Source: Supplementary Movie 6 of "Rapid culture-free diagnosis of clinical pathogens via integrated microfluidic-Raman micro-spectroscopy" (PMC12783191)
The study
The authors build a microfluidic device that desalts a liquid sample and passes it over electrodes on a chip, where an AC voltage exerts dielectrophoretic forces on cells. It is intended to prepare microbes from patient samples for identification by single-cell Raman spectroscopy.

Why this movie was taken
It is one of a set testing different microbial species on the same chip. Here the cells are Enterococcus faecalis, a Gram-positive clinical isolate, stained with the fluorescent dye BactoView Live Red and suspended in deionised water at about 5000 CFU/ml. The view is a single greyscale fluorescence panel over the interdigitated electrode (IDT) array, whose electrodes are 20 µm wide; the paper does not say which of the stripes, lighter or darker, are electrodes. Flow is 200 µl/min (the movie legend prints mL/min). The AC voltage (40 V, 100 kHz) is switched on at 5 s and off at 125 s. The printed clock runs from 1 to 130 s, about 1 s per frame; no scale bar.

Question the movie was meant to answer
How do the stained cells behave over the electrode array before, during and after the AC voltage is applied?

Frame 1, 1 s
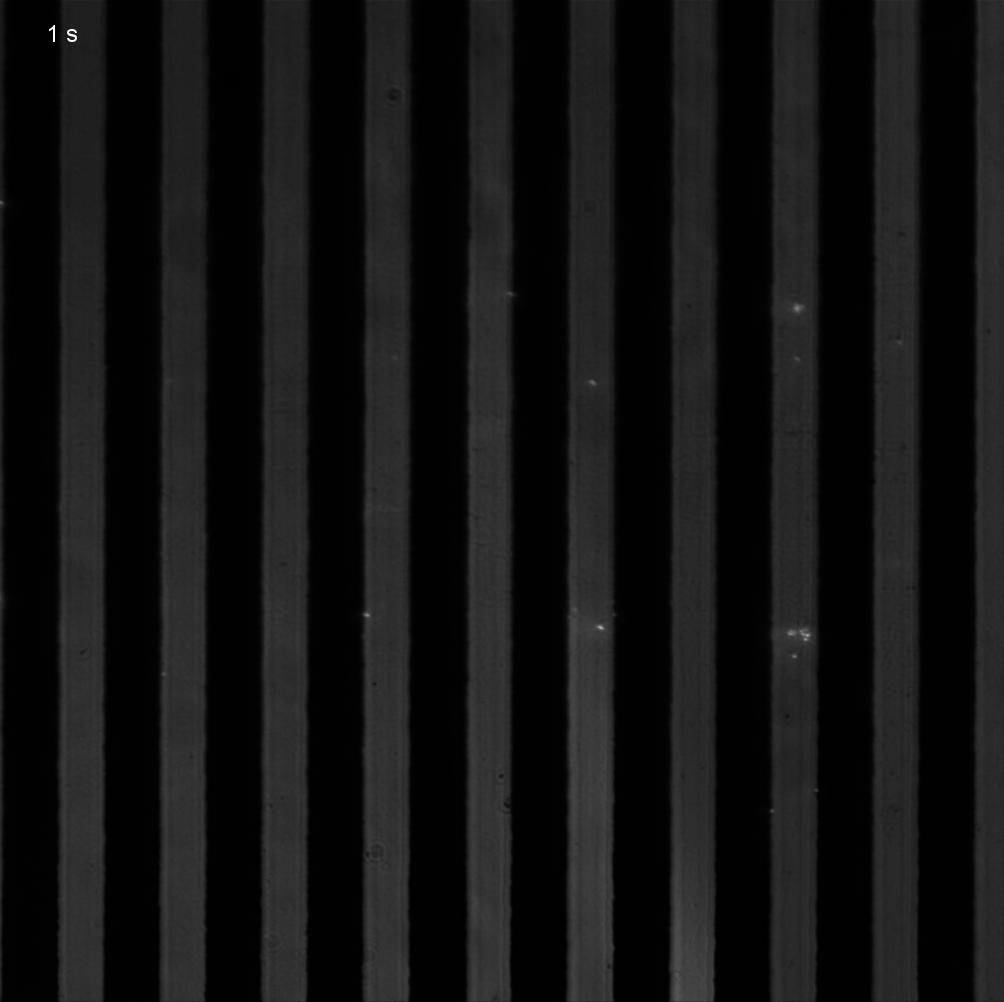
The system is a suspension of Enterococcus faecalis, cocci about 1 µm across that usually occur as pairs or short chains, carried by flow over interdigitated electrodes. BactoView Live Red, a nucleic-acid dye, makes them visible. They have no flagella, so any travel should come from flow, electrical force, settling or Brownian motion.

In deionised water, a coccus with an ion-rich wall and cytoplasm should polarise more strongly than the surrounding medium. The AC field should then pull it toward the strongest field gradients, normally at electrode edges (positive dielectrophoresis). Switching the voltage on and then off asks whether this pull can overcome drag, hold the cells, and release them again.

At 1 s the voltage is still off, so nothing here is field capture. The array is nearly empty of stained cells: a few isolated spots and one small cluster lie in the middle of lighter stripes as well as along their margins. The sharp spots are probably cells or small clumps already stuck to the surface, and the cluster may be an enterococcal aggregate, but one frame cannot separate these from drifting cells or stained debris. Few are seen over the darker stripes, though those may hide or dim them, so this is not evidence of preference.

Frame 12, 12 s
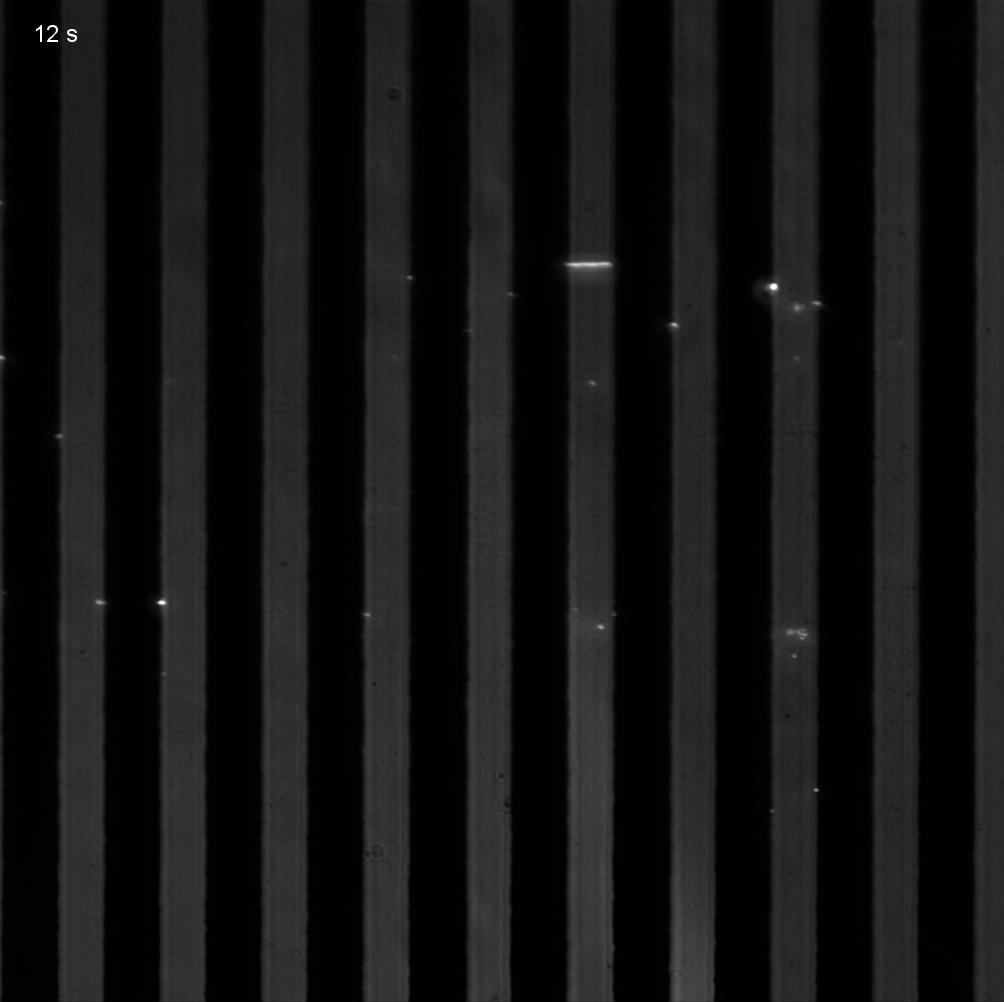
The AC field is now capturing enterococci out of the flow. Nothing settled on the array up to 5 s, but at 6 s, within about a second of voltage on, new stained spots sat on stripe edges, and others joined one by one to 12 s. Most stay where they landed, so the pull toward steep field gradients exceeds drag there, as expected for positive dielectrophoresis. At 5000 CFU/ml only about 17 CFU enter the whole device per second, so supply probably limits accumulation.

At 9 s a bright bar appears across a lighter stripe at right angles to its edges, already at full length, and then holds still. It is probably a chain of cocci, or an aggregate drawn out, aligned along the field between neighbouring electrodes. In other work, bead chains lie flat in the gaps but stand upright over the electrodes (PMC6187656), so a flat bar would make the lighter stripes the gaps. A stained fibre or a cell shuttling during exposure remains possible.

The mid-stripe spots and cluster have not moved, supporting the idea that they were already stuck to the surface.

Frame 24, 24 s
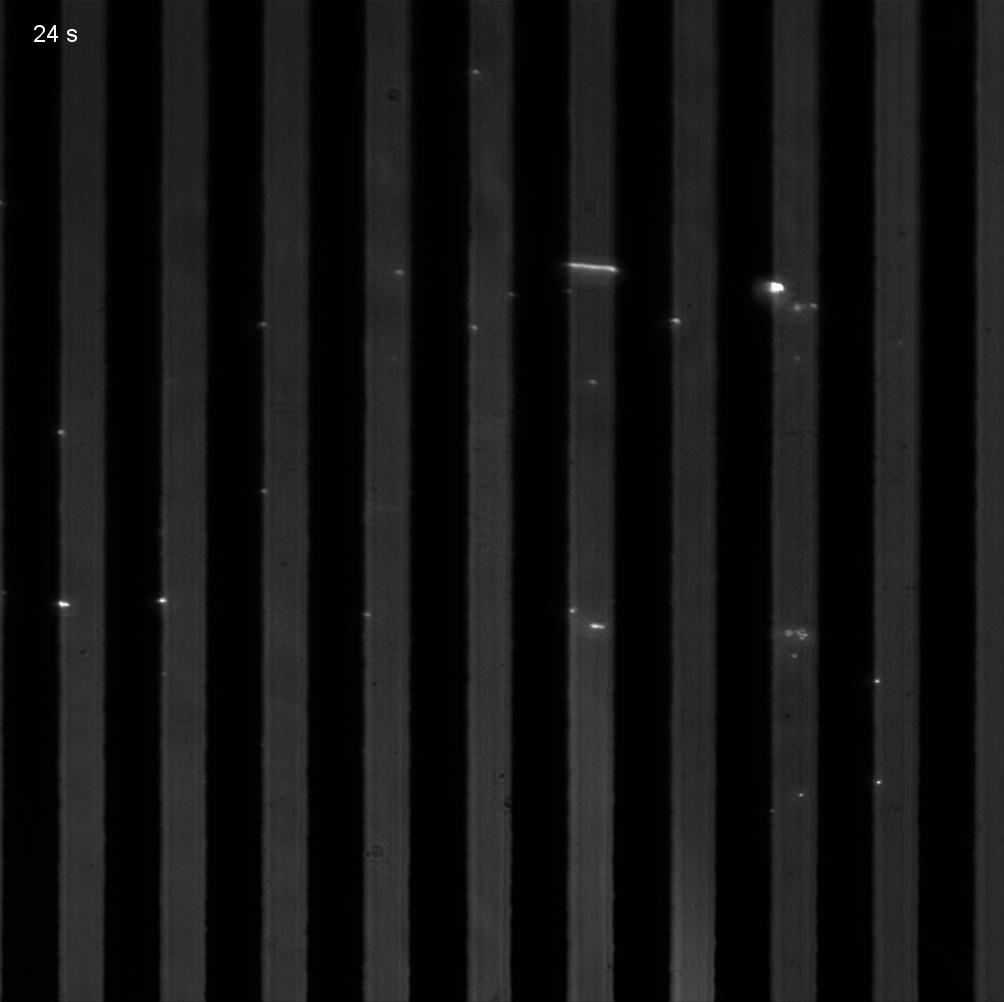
The enterococci are still being captured, but the held cells now also rearrange, partly in a single jolt. New stained spots settle singly on stripe edges, most of them left margins, and the bright spot there swells by 24 s, probably as later arrivals join a trapped clump. Polarised cells attract one another end to end and sharpen the local field, so capture sites can recruit more cells.

Trapping is not rigid. At 15–16 s a right-edge cell disappears as a bright spot appears on the opposite edge at the same height, both sites being lit during the change, which suggests that a cell crossed the stripe leftward. Then between 17 and 18 s about eight of some twenty established spots shift or vanish together. One right-edge cell moves about 5 µm inward, another is lost as the spot opposite brightens, and the bridging bar tilts while staying continuous, as a field-aligned chain pivoting at an end would. Such a simultaneous shake suggests a brief pulse in the flow or field reaching the whole array, not cells slipping one by one. The left-edge bias fits leftward drag, but flow direction is unstated.

A mid-stripe spot brightens about twofold at 24 s, probably gaining a cell.

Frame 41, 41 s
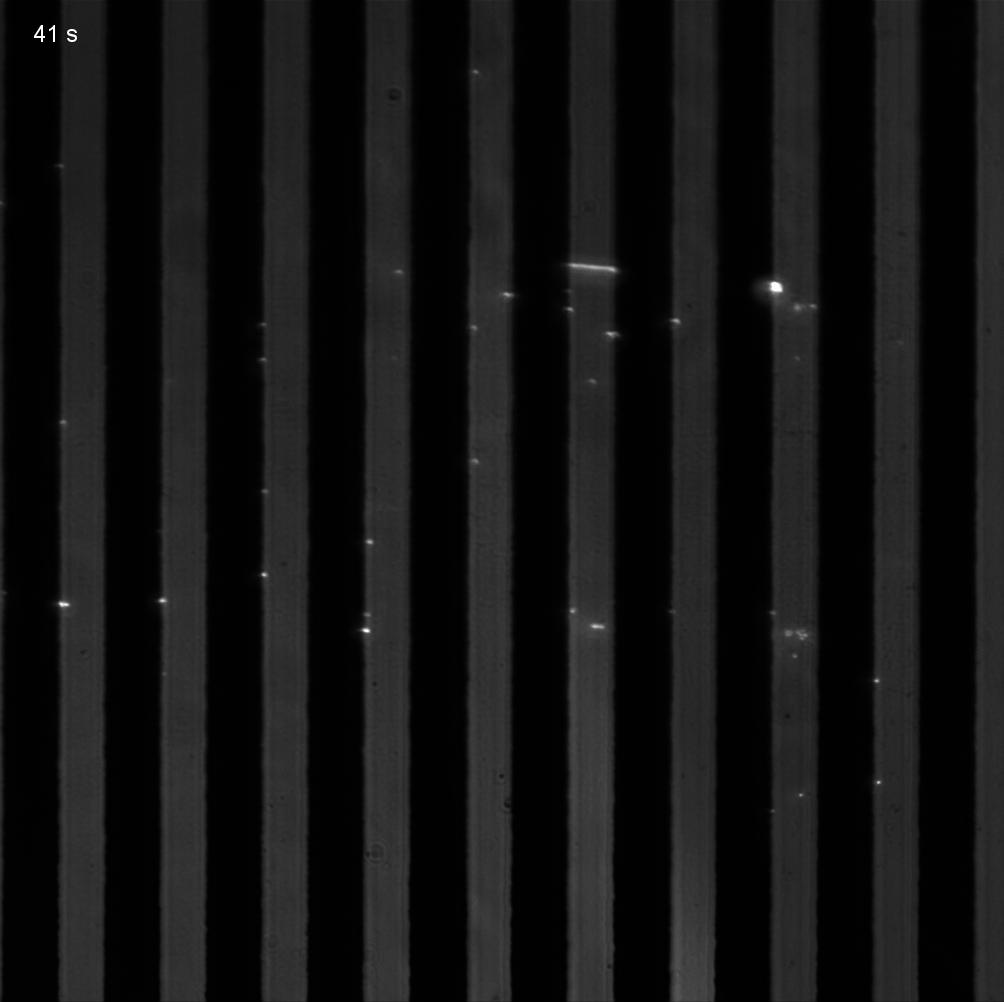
Capture of enterococci continues at a supply-limited pace, and the hold on them looks firmer than at 14–18 s. About ten more stained cells or small clumps settle, nearly all on left edges. They come in bursts, several by 27 s and more between 35 and 41 s, as expected if sparse cells arrive at random. Almost every earlier capture remains, and free edge is still plentiful, so trap sites are not filling up.

Most newcomers land alone. The bright clump gains no obvious cells, so the recruitment proposed earlier is at best occasional here, though one right-edge spot brightens by 41 s, perhaps by gaining a cell.

Held cells can still slip: two edge spots shift several micrometres along their stripes, in opposite directions. This suggests local rearrangement rather than sweeping by one uniform flow, although replacement by new arrivals is possible. The persistent left bias suggests that approach direction or fluid motion favours one edge. The bridging bar stays put, making a shuttling cell less likely than a held chain or fibre.

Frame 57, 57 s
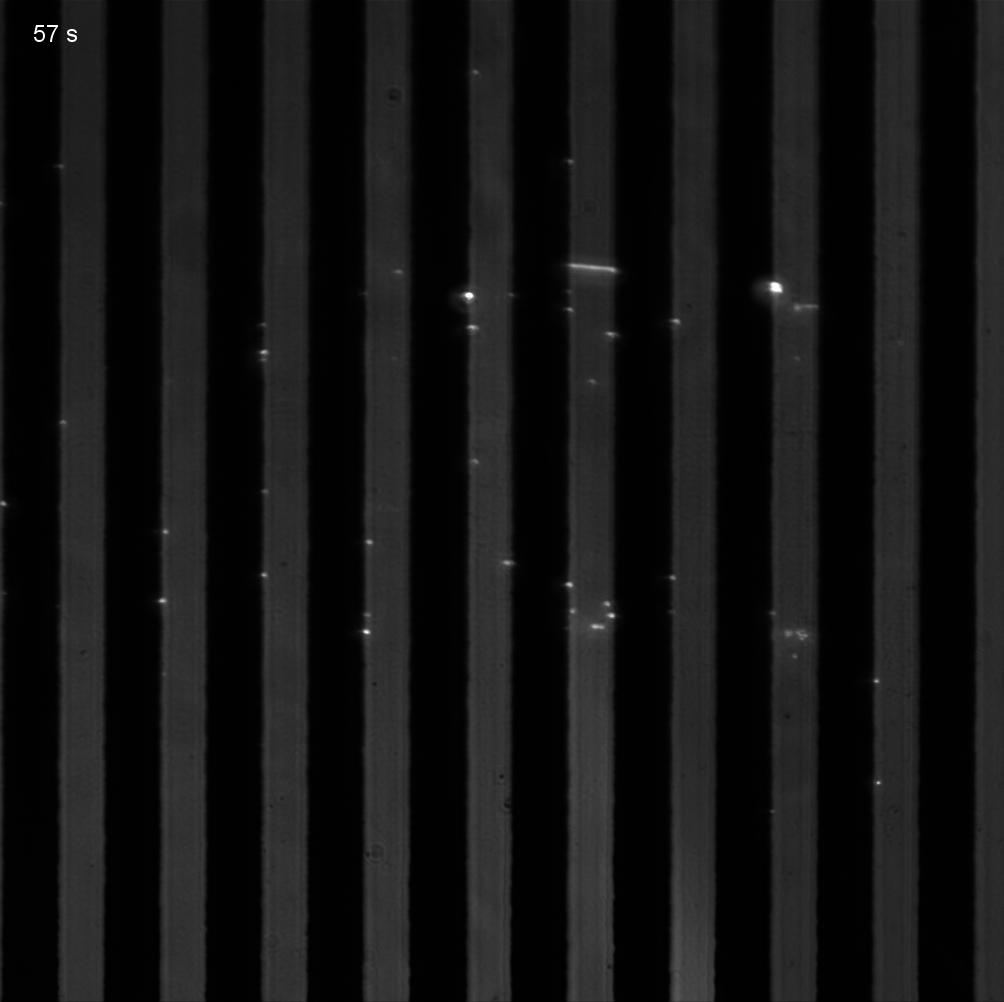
The field is still pulling enterococci out of the flow at the pace they arrive, but the traps remain leaky. About ten more cells or small clumps settle on stripe edges, scattered in time from 44 s, with a burst between 54 and 57 s. Most take left edges, but at least three settle on right edges, so the bias is not exclusive.

A bright cell or clump held on a left edge disappears between 44 and 46 s. A mid-stripe spot is lost by 54 s, so not every spot away from the edges is firmly stuck. Between 54 and 57 s a right-edge spot nearly vanishes as a much brighter one appears on the opposite edge at the same height. A crossing like that suspected earlier is possible, but the brightness fits a newly arriving clump better, perhaps taking that cell with it.

Several newcomers land close to cells already held, so local recruitment regains some support, though chance is possible. Near the brightest clump, two spots become joined in a short bar across the stripe, consistent with cells linking along the field.

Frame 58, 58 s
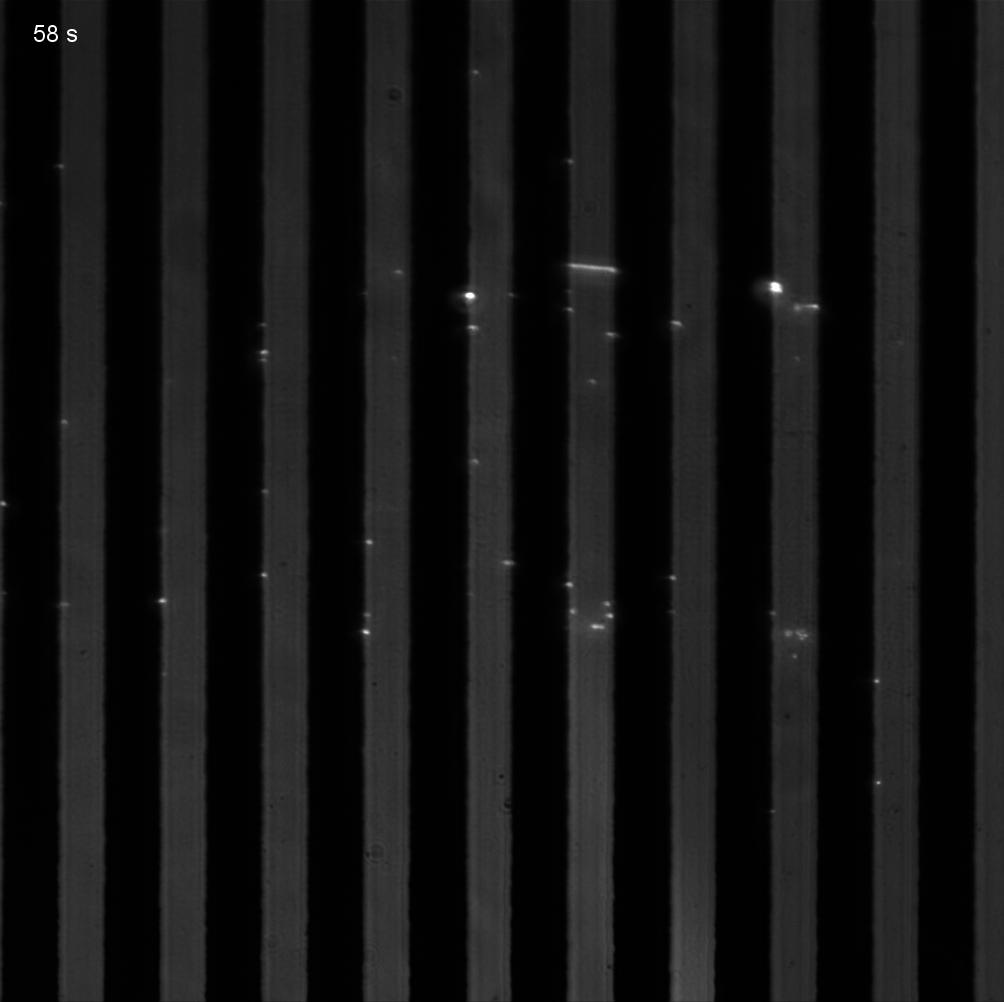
Capture and leakage of enterococci continue side by side within this one second, so the held population is the balance of the two. One cell or small clump on a left edge fades almost completely, leaving at most a faint trace. It was probably tugged loose by drag or electrically driven fluid motion, though a shift out of focus is possible. Meanwhile a new stained spot settles on the left edge of the neighbouring stripe. It lies well away along the electrode, so nothing shows that it is the same cell.

The very bright clump that appeared by 57 s stays on its edge, so it is trapped rather than passing by. A right-edge cell near the mid-stripe group moves inward by less than 1 µm and loses about a third of its signal, another sign of loose holding. The short bar beside the brightest clump brightens toward its right-edge end, consistent with a field-aligned chain gaining a cell or settling into focus. Most other captured cells hold still.

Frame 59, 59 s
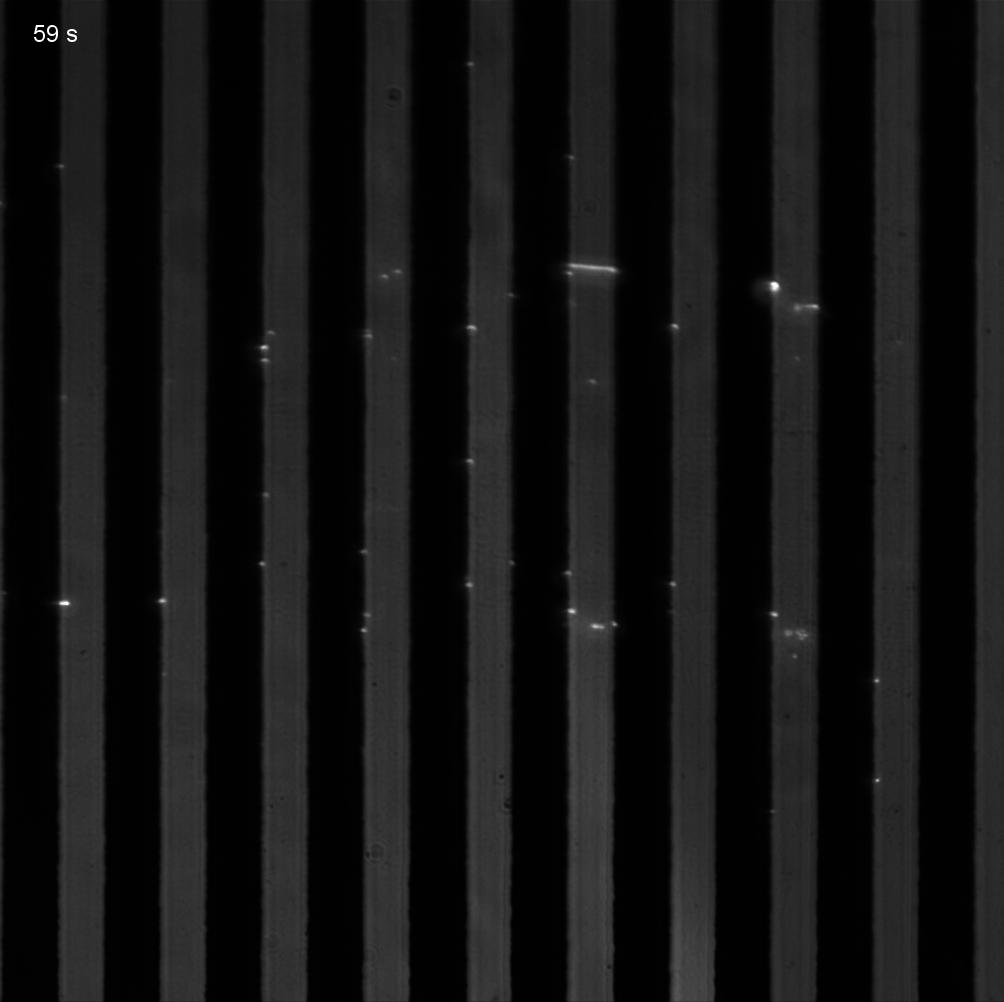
The held enterococci are shaken all at once in this second: about half of the roughly forty established spots vanish or shift, against very few in the second before. The very bright clump that appeared by 57 s is gone, so it was trapped for only about two seconds. A large aggregate feels a stronger dielectrophoretic pull but also more drag, which may have torn it free. The faint cell on the opposite edge remains, so the clump did not carry it off. The brightest clump stays on its edge but sheds about a third of its signal, probably losing cells from the aggregate.

Right edges lose cells: one below the bridging bar disappears, and a pair near the mid-stripe group gives way to a single spot. Left edges both gain and lose cells, but several sites appear or brighten, including a strong new one on the leftmost full stripe. Transfer across stripes is possible but untraced.

Several surviving spots sit a few micrometres up or down their edges, in opposite directions, arguing against uniform sweeping. The synchrony across the array points to a shared trigger, probably a brief disturbance of flow or field that is turned into different local motions at each site. The bridging bar and the oldest mid-stripe spots hold.

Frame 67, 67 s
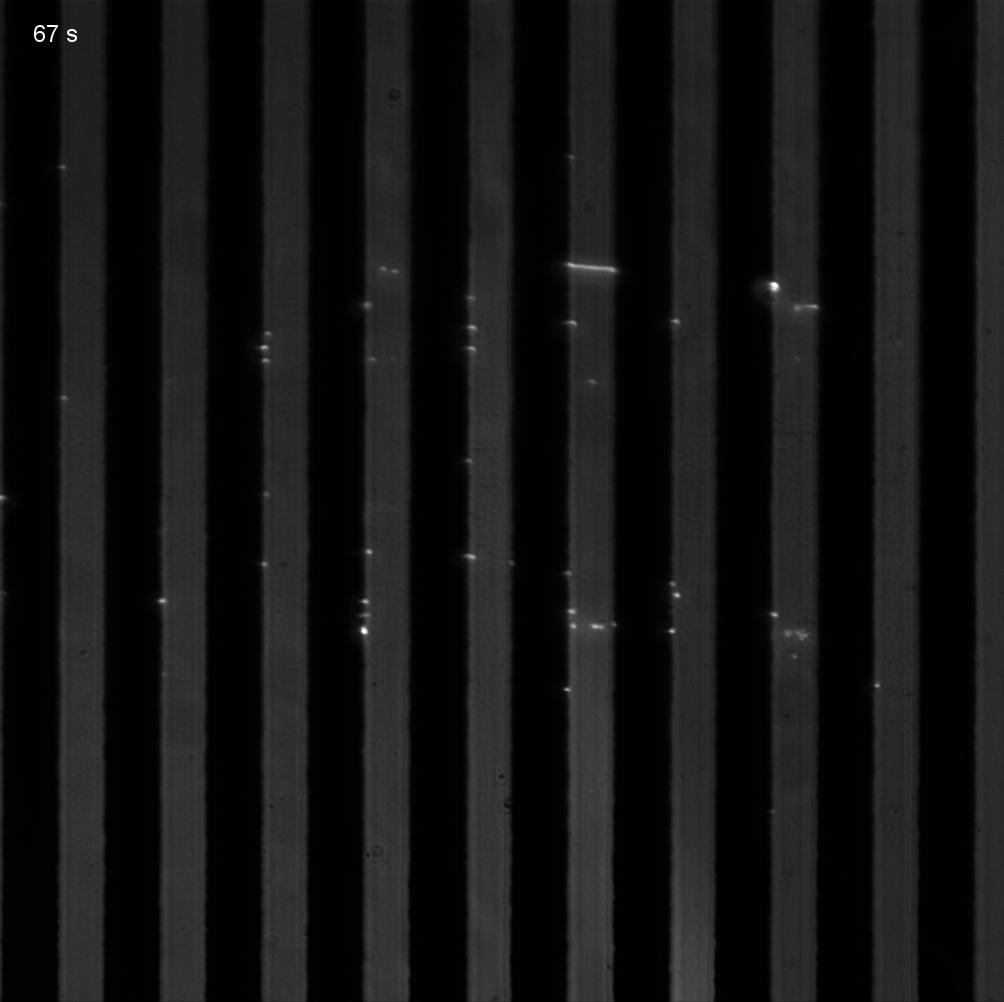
The enterococci turn over while the held population grows modestly, and the left-edge bias now has a likely cause. A cell or small clump sits on a right edge at 60–61 s, then is gone by 62 s as one of similar brightness appears at the same height on that stripe's left edge. On another stripe a right-edge cell seen at 61 s is replaced in the same way at 62 s, and a third, near a right edge at 62–63 s, by a left-edge spot at 64 s. Three swaps matched in height, timing and brightness favour crossing, probably driven by leftward drag, with the far edge as the firmer trap.

Several newcomers settle near cells already held, and one left-edge site brightens strongly by 66 s, strengthening the case for local recruitment. They sit micrometres apart along the edge, perhaps because side-by-side dipoles repel.

Bright clumps again prove short-lived: one appears by 62 s, looks double at 63 s and is largely gone at 64 s, and the strong leftmost-stripe spot from 59 s is lost by 63 s. The bridging bar and brightest clump hold.

